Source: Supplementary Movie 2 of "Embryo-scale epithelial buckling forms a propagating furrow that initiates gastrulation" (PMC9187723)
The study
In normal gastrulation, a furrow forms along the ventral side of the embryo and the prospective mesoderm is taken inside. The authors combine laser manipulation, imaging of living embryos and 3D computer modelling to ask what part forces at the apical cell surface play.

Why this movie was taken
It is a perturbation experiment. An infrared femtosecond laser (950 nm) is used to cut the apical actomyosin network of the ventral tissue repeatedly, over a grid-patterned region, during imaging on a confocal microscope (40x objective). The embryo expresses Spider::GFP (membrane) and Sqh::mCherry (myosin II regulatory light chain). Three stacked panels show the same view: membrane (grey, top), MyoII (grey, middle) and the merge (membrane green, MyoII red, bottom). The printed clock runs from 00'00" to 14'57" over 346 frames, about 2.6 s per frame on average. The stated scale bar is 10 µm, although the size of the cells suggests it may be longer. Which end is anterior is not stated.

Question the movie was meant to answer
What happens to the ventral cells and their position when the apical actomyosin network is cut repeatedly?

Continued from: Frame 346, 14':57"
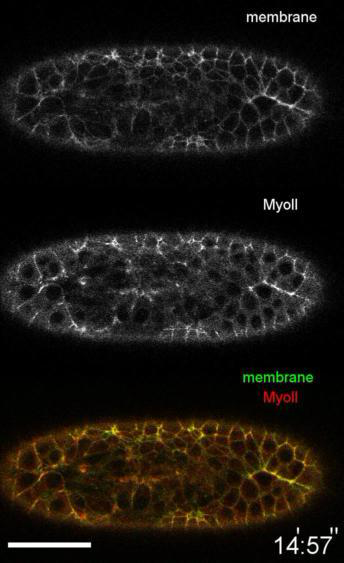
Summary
At the start, ventral cells are already constricting apically, with MyoII dense in a band along the embryo. The first grid cut (about 5 s) breaks the network into islands, and by 26 s the apices have widened. After early cuts, MyoII strands reappear in about 30–40 s and reconnect the sheet until the next one. Rounds of cutting follow at 01:20, 02:33, 04:07, 05:25, 06:22, 08:14, 09:08 and 10:00, several with further passes (02:38, 04:17, 06:30, 06:43, 10:08), and probably at 10:44. None is recognisable in the last four minutes.

The uncut ends keep their MyoII and apparently bend inward from about 02:00. By 04:07 both are hollows rimmed by MyoII, and neighbouring cells stretch toward them. These ends belong to a section only about 30 cells long, so they are not the poles. One closes into a membrane- and MyoII-rich seam by 10:11. The other narrows to a slit, and cells nearly meet across it at 14:57. The middle cells still form an open sheet, with sparse MyoII and no paired walls. Linked apical contraction is probably needed for folding, but short reconnection alone does not explain why the sheet stays open after cutting stops.

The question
The movie answers this partly. Repeatedly cut cells lose connected MyoII, relax, then rebuild the network, more sparsely late on. The central sheet stays largely at the surface without folding, while the uncut ends sink: compare 00:00 with 04:01, 06:45, 11:16 and 14:57. The cut and recovery cycle is clearest between 00:00 and 01:20 and from 04:07 to 05:25. In the paper's Supplementary Movie 1, the network recovers about a minute after a single line cut and the tissue then moves inward, so one cut does not by itself stop internalisation. In Supplementary Movie 4, uncut embryos form the furrow.

The cells' exact depth is unknown, because each frame is a single plane and focus shifts, notably at 02:25, 04:01, 06:45, 09:00, 10:11, 11:16, 12:18 and 13:49. No off-target grid with the same dose is shown here, so laser damage could contribute. Late MyoII weakness is also ambiguous, given bleaching and depth.

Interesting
1. Early MyoII recovery repeatedly takes about 30–40 s. Rho1 activation may persist without tissue-wide tension, leaving network assembly to set the delay. Confidence in the timing is moderate; in the cause, low. Cutting while imaging a Rho1 sensor and RhoGEF2, or partly inhibiting Rho kinase, would test this.

2. Each end folds without a continuous furrow between them, and nearby cut cells lengthen toward the pits. Folding may be locally self-sufficient, with the intact ends pulling on softened tissue. Optogenetic Rho1 inhibition confined to one region likewise leaves the furrow forming outside it [PMC8896829]. Confidence is high for the separate folds, moderate for the pulling. Cutting between a pit and the central sheet should shorten these cells if they are under tension; light-sheet imaging would give depth.

3. The middle stays open for four minutes after the last probable cut. After early optogenetic inhibition, apical myosin returns late, weaker and unevenly, and some embryos never fold [PMC8896829], so a missed window is possible, as is laser damage. Confidence is low. Stopping the cuts after one, three or five rounds would separate these.

4. Some central cells become wide and rounded late (11:16, 14:57). They may be passively stretched, damaged, sectioned below their apices or, more speculatively, preparing to divide while still outside; other work shows that Tribbles normally delays mesoderm division. Confidence is low. A histone marker, a viability dye and full z-stacks would distinguish these.

